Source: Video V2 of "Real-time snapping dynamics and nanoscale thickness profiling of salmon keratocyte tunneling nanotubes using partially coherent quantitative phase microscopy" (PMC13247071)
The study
The authors use label-free quantitative phase microscopy to measure the height and width over time of tunneling nanotubes (TNTs), long thin membrane extensions linking cells, in live Atlantic salmon skin keratocytes. The cells migrated out of scales placed on silicon wafers and were kept at 12 °C for 2–4 days.

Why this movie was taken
It is one of the time-lapse recordings used to follow TNTs. Untreated cells, no dye; single panel. Colour is optical phase delay in radians (blue low, red high, bar -1 to 13), which depends on thickness and refractive index. Each map is reconstructed from five interferograms (60x/1.2 NA water objective, 532 nm). Background is not subtracted, so slow flicker is possible; sudden red–blue jumps in thick cell regions are phase-wrapping artefacts. The sample sits on a motorised stage. The printed clock runs 00:00 to 07:37, apparently min:s, about 1 s per frame (the text states 600 ms intervals). Scale bar 20 µm.

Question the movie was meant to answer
How do the TNT and the cells attached to it behave over the recording?

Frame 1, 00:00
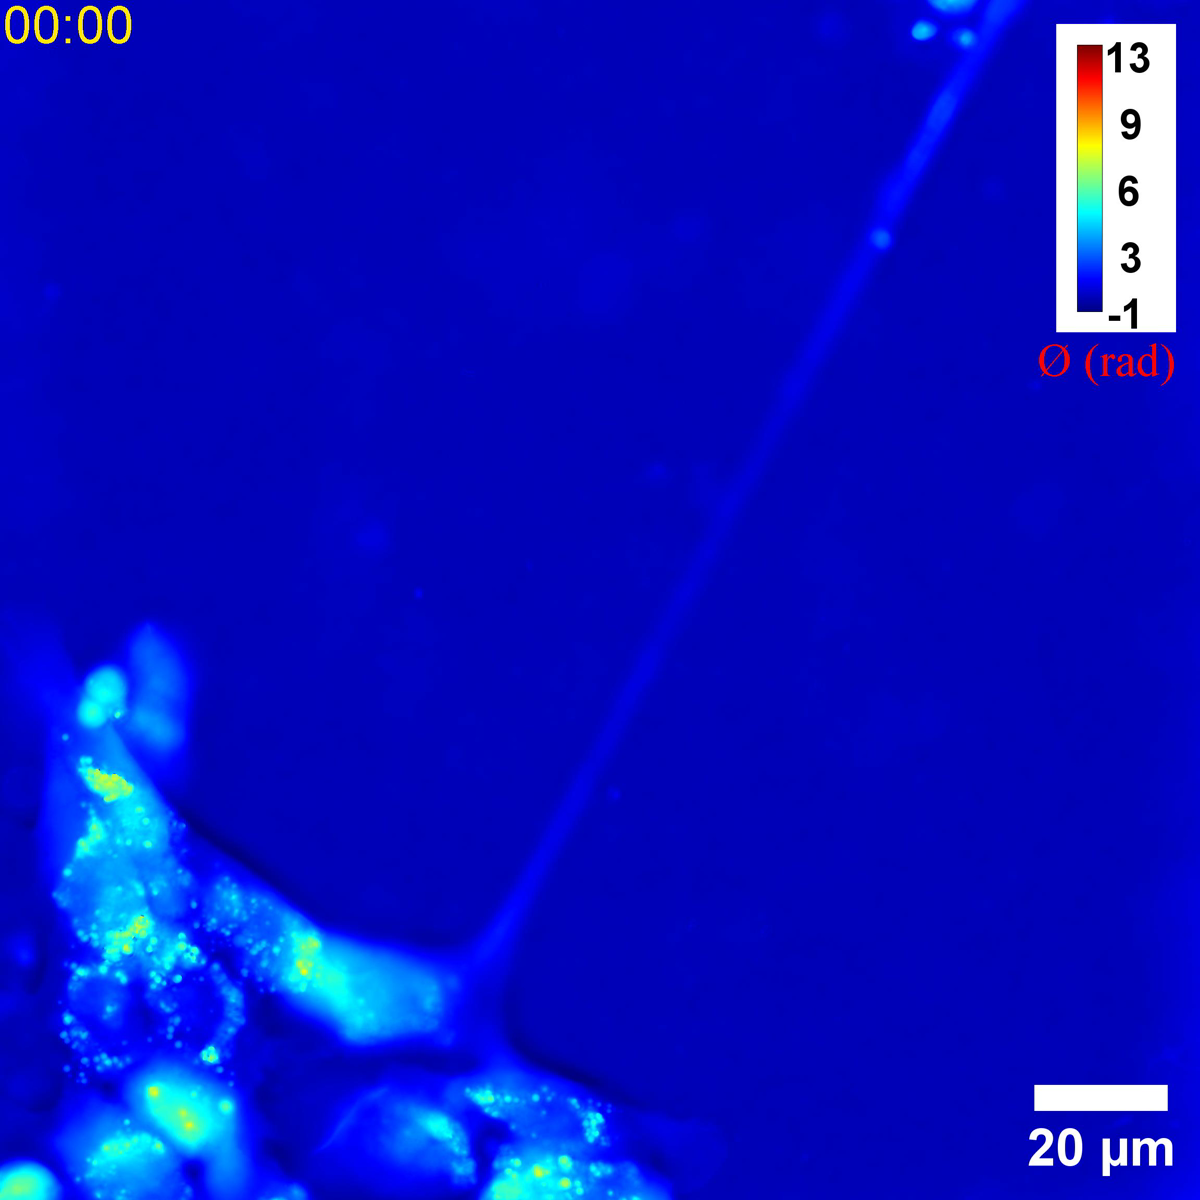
These are Atlantic salmon skin keratocytes, epithelial cells that crawl out of the scale to close wounds, and one long tunneling nanotube runs from their cluster. In other cells, such tubes are membrane sleeves around an actin core, sometimes with microtubules; they often hang free of the substrate, can carry vesicles or organelles, and may form when touching cells move apart. Optical phase rises with both thickness and refractive index, so the label-free recording can follow tube dimensions and attached cells, but cannot by itself show a cargo's identity or an open connection at the ends.

At the start the tube is intact and probably under tension: it runs nearly straight for at least 160 µm across cell-free silicon and leaves the field before its far partner is seen. At the near end it widens into a thin, forked root joining two neighbouring cells, whose concave free edges suggest that they share the pull. Phase is low along most of the tube but higher toward the far end, near a small round swelling that could be cargo, a membrane bead or an attached vesicle; only movement could help separate these. The cells are packed with refractile granules, probably lipid droplets or other vesicles, and one beside the root has a thick, smooth, granule-poor region facing the tube.

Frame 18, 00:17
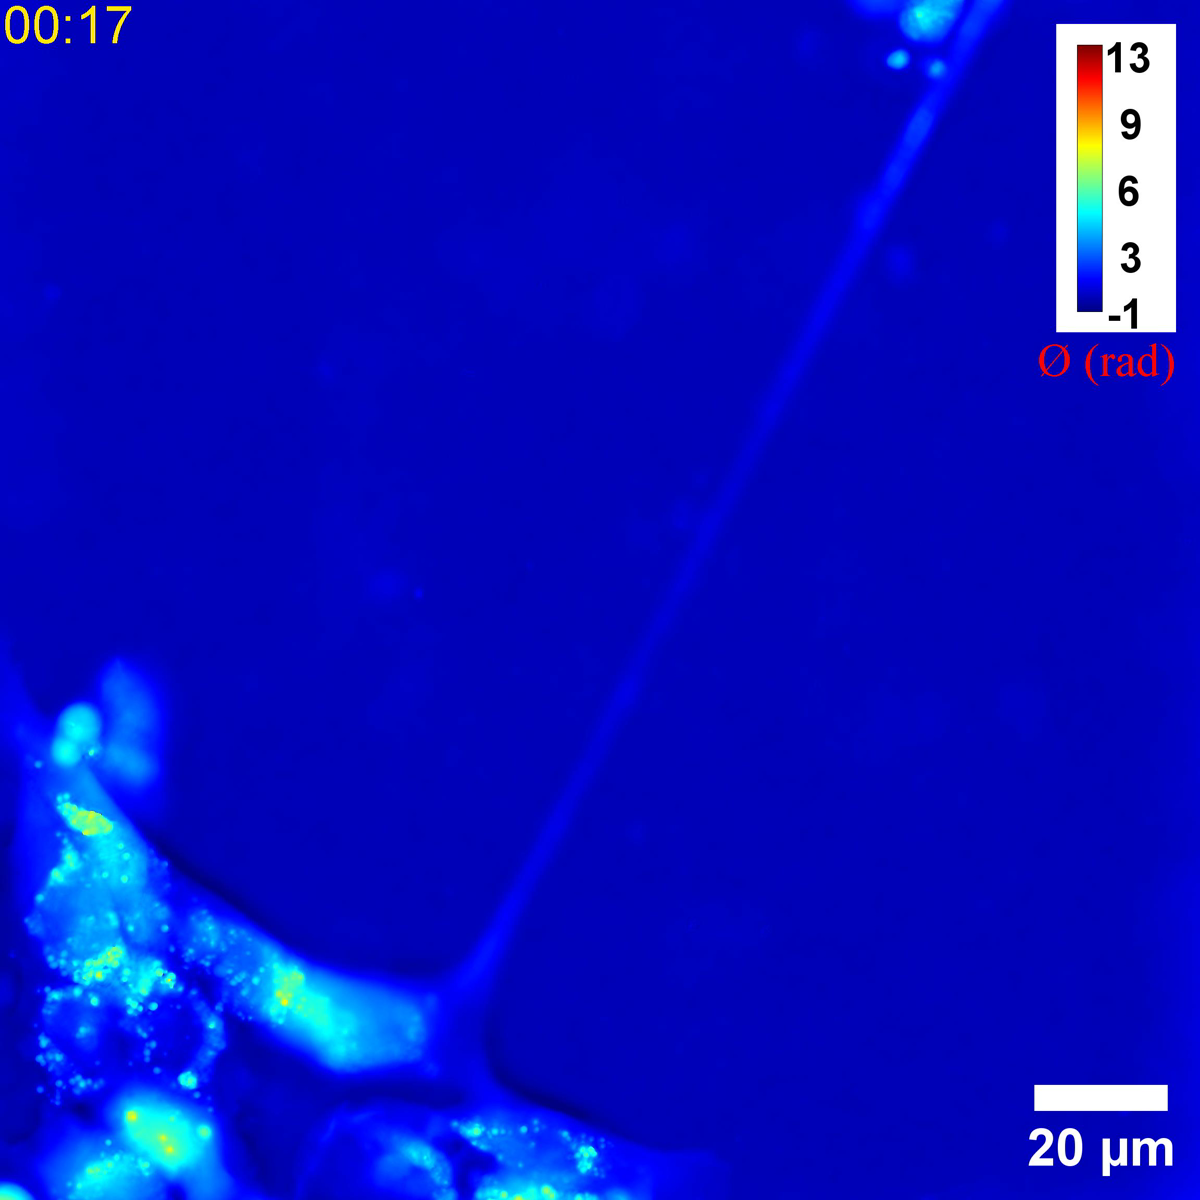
The tube and its cells hold a stable connection through these 17 seconds. The tube stays intact and nearly straight, its forked root still joins both neighbours, and their edges keep the same curve, so tension along the tube is probably steady. The cells and tube shift together by about 6–7 µm without distorting; this is probably stage or sample drift, so it should not be read as crawling. Within that shared shift, the granule clusters largely keep their arrangement, with no clear transport of vesicles into the root.

The small round swelling noted earlier was not cargo or a membrane bead held in the tube. It separates sideways to several micrometres away and fades, while the tube beside it remains whole. It was probably a particle in the medium lying over the tube or loosely touching it, now carried off and perhaps out of focus. The tube's higher-phase far stretch persists without that particle, so locally thicker or denser tube contents remain possible there.

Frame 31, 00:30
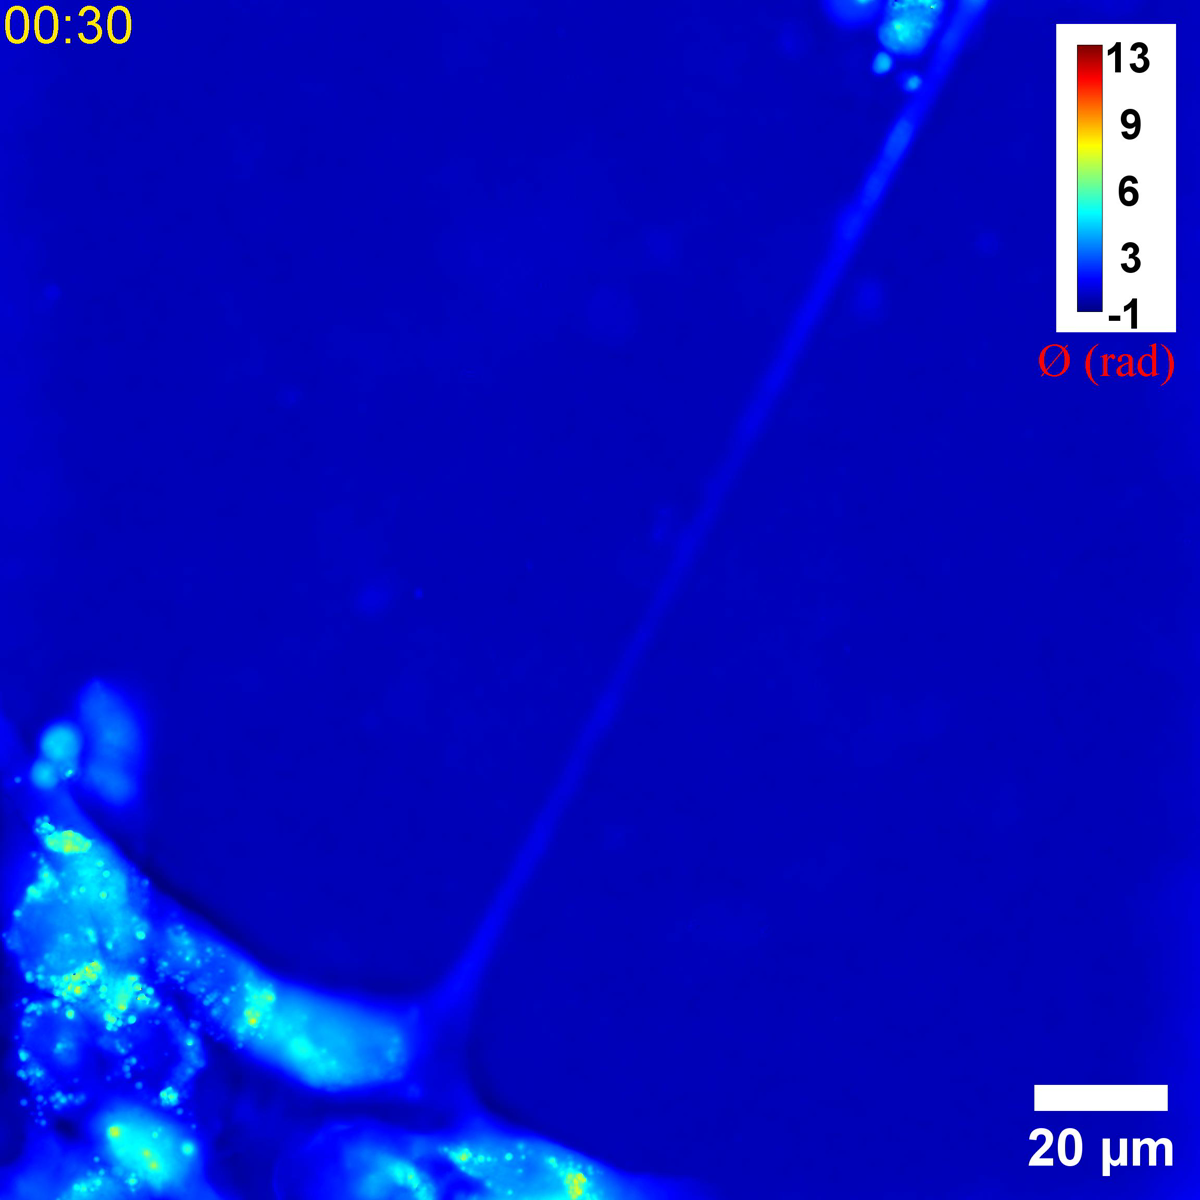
The tube still holds its two neighbours under what looks like steady tension: it stays unbroken and almost straight, and the forked root keeps its shape. The whole field slides another 4 µm or so in the same direction, most simply read as continuing drift. Two swellings in the tube's higher-phase stretch move with that drift and keep their spacing of about 15 µm. They are therefore stationary relative to the tube, more like fixed thickenings or stalled contents than cargo in transit.

In the cell beside the root, the densest granules slip slightly away from the smooth, granule-poor end, by roughly 2 µm beyond the shared drift. This is probably a small internal rearrangement, by cytoplasmic flow or motor transport, though a slight focus change could contribute. No granule enters the root.

The granular body with small satellites beside the far tube shifts along with it, while the satellites change position slightly, so they are probably only loosely attached vesicles or cell fragments.

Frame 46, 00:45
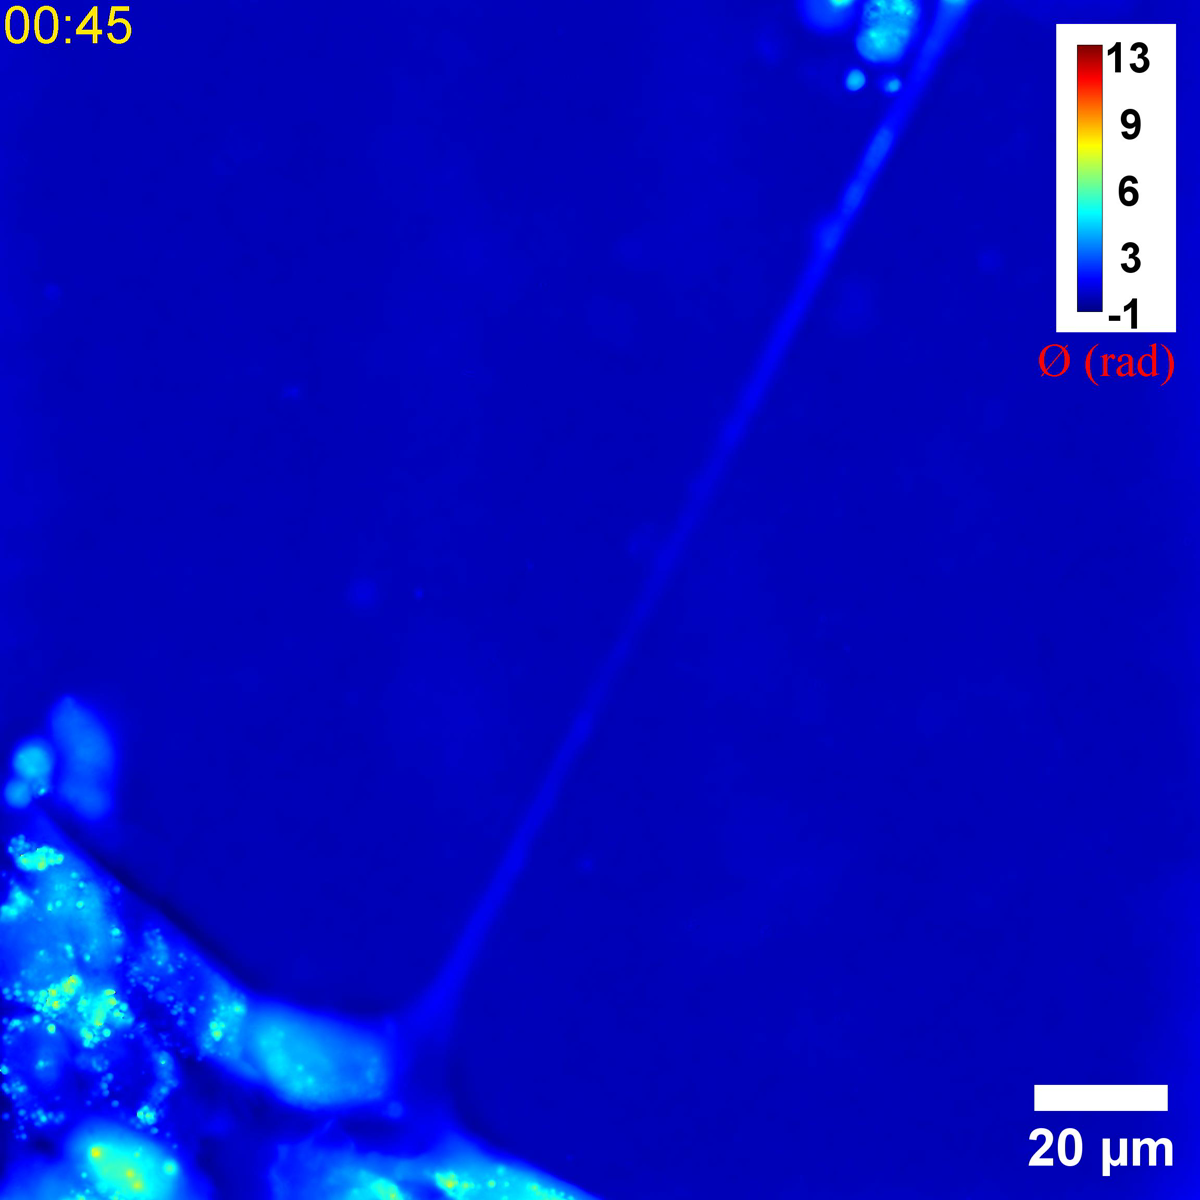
The tube still holds, and its near end may be pulling slightly away from the far one. The cells and root move about 4–5 µm in the shared direction, while the tube's swellings and the body beside its far stretch move only 3–4 µm. If real, that 1–2 µm difference would mean slight stretching of the tube under tension, perhaps as the cluster retracts, though non-uniform sample movement could also explain it. The tube stays straight and its root forked, so the change has not disturbed either connection.

The swellings keep their roughly 15 µm spacing, again arguing against independently moving cargo. They look more beaded now, but granules in the cells are also crisper, so focus may have changed.

Beside the root, the granule band and the smooth end move apart slightly again, and a rounded, denser region stands out within that end, possibly the nucleus. No granule enters the root. The satellites by the far tube turn around each other, supporting loose attachment.

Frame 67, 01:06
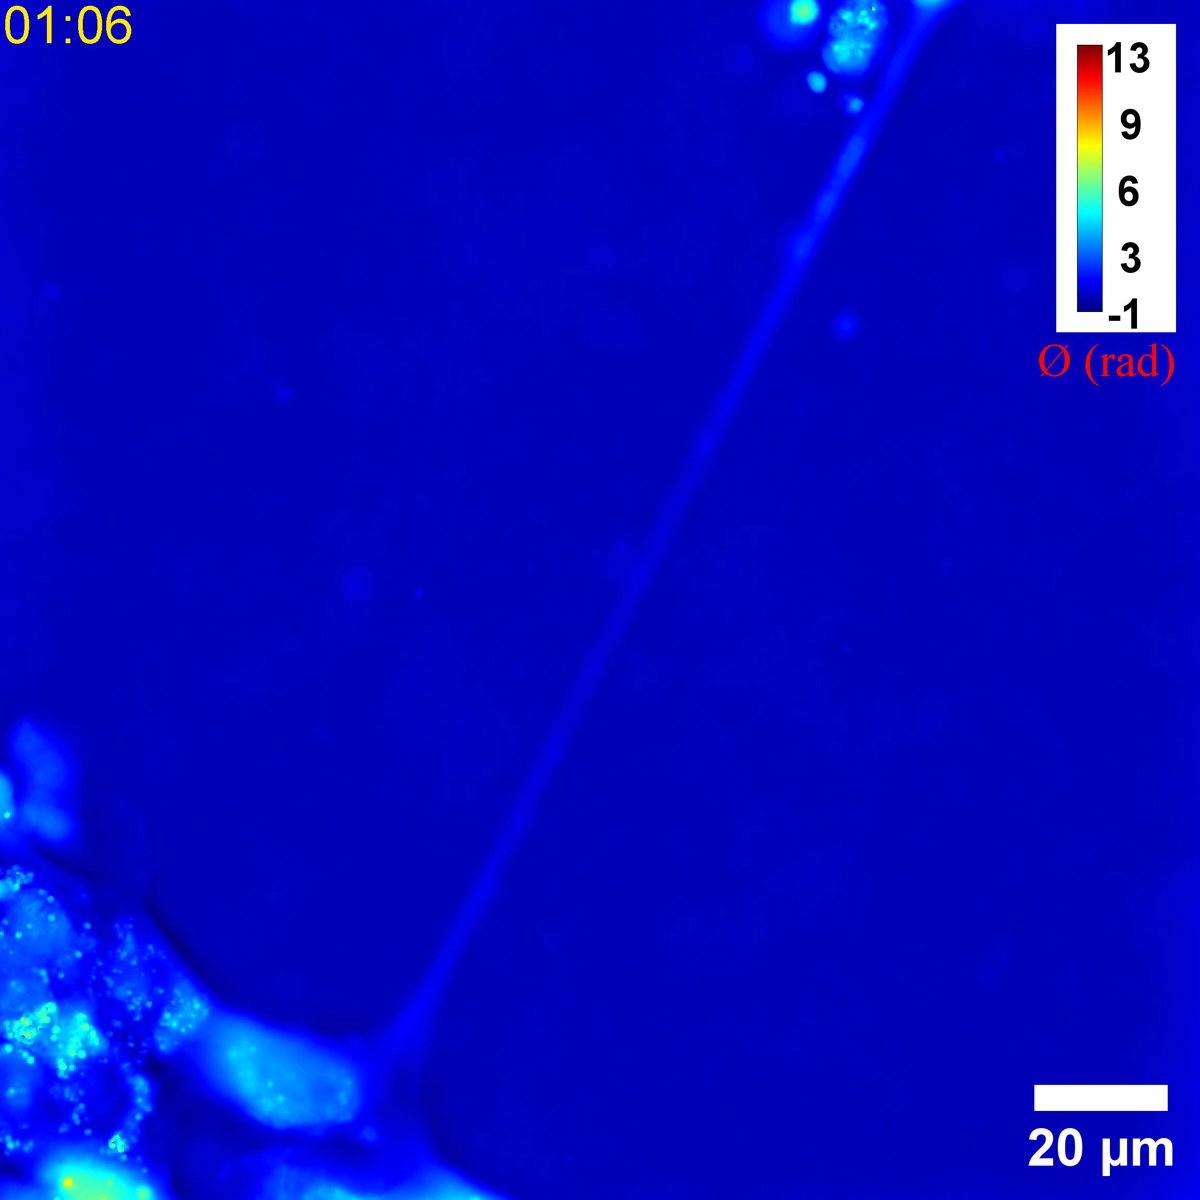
The tube keeps holding its two neighbours while the cells behind the root rearrange, and it seems to be stretching slowly toward them. The root stays forked and the tube nearly straight. The swellings keep their spacing and move about 4.5 µm with the shared drift, but faint thickenings nearer the root move roughly 1–3 µm farther, the lag growing toward the root. One of them is now about 84 µm from the main swelling, against 80 µm near the start. A graded change shared by several marks fits tension drawing the tube out, as hinted earlier, better than cargo travelling on its own.

In the cell beside the root, the granule band draws a further 2–3 µm away from the smooth end, continuing its earlier trend. The free edge farther from the root, straight before, becomes bent, with a faint thin veil just outside it. These cells are probably shifting their contractile pull or adjusting thin lamellae at that margin, although a focus change could also expose a thin sheet already there.

The lobed body on this edge bends and moves slightly more than the cells, so it is probably a soft, loosely held bleb or fragment. The satellites by the far tube keep turning around each other.

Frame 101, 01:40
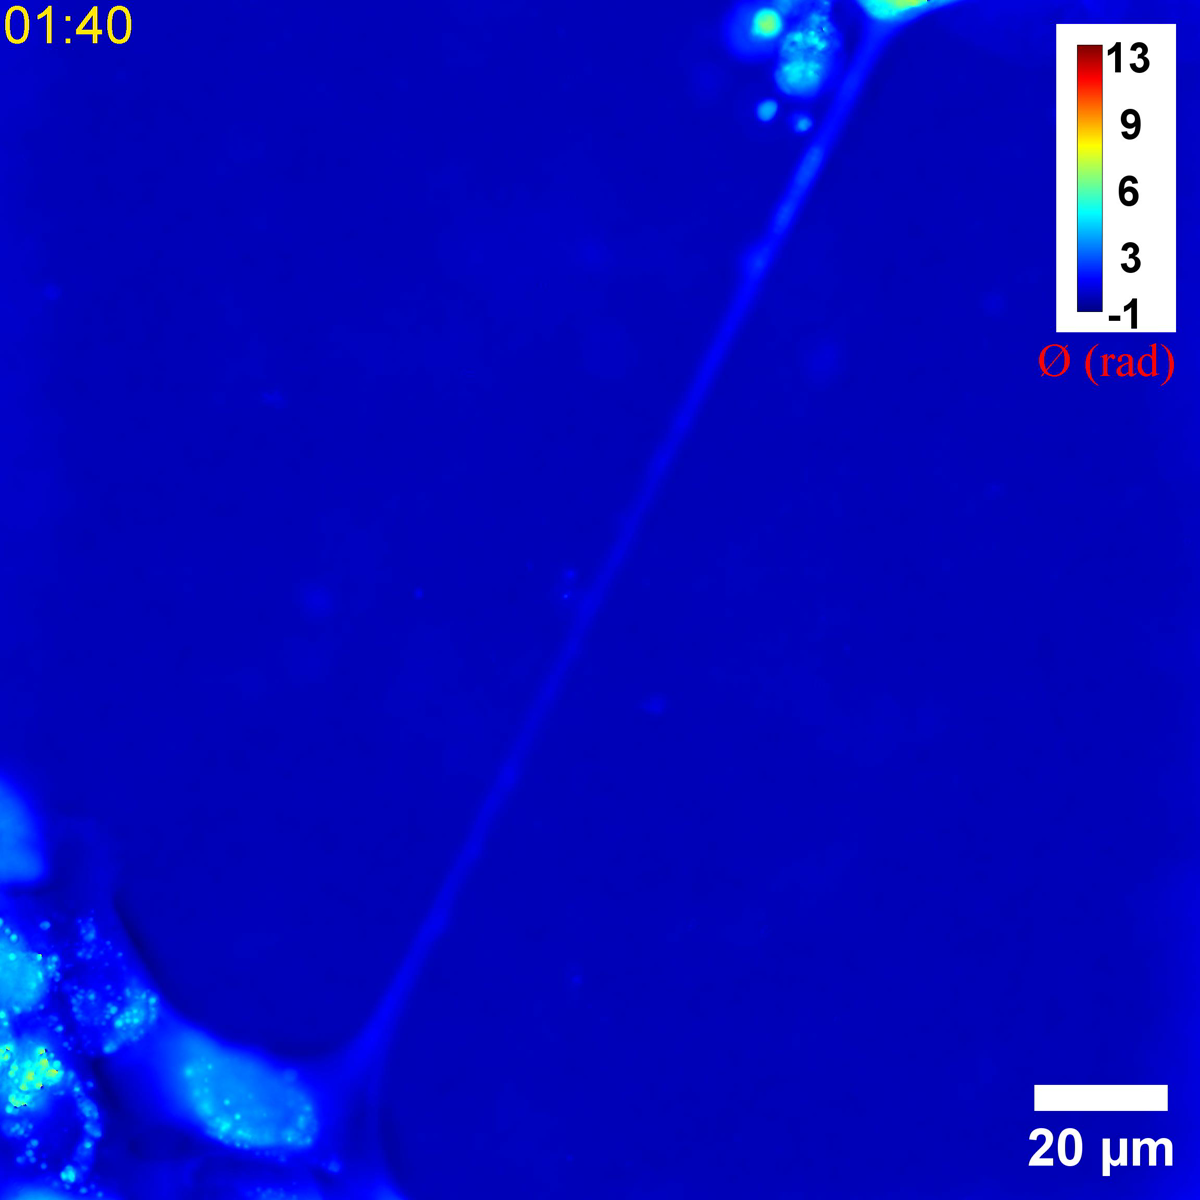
The tube's far anchorage now comes into view: it flares into a dense, high-phase body with a thin, concave margin beside it, probably the far partner cell. A similar flare at both ends suggests that the cells' edges are drawn out toward the tube under tension, though phase cannot show whether either end is open. The swellings move about 7 µm, mostly with the continuing shared drift, and keep their mutual spacing. Faint thickenings in the middle and near parts of the tube go on moving away from them, by another 2–3 µm, while the stretch around the swellings does not lengthen. The tube is therefore still being drawn out slowly toward the near cells, mainly beyond the swellings, with no sign of cargo transport.

Beside the root, the cell keeps elongating: its granule band and nucleus-like region separate by another 3 µm or so, leaving a smoother, lower-phase stretch between them. Its free edge, bent earlier, settles into a smooth concave arc running into the root. Contractile pull between the cluster and the tube anchorage could produce both changes. The veil at that margin persists, favouring a real thin lamella over a passing focus effect.

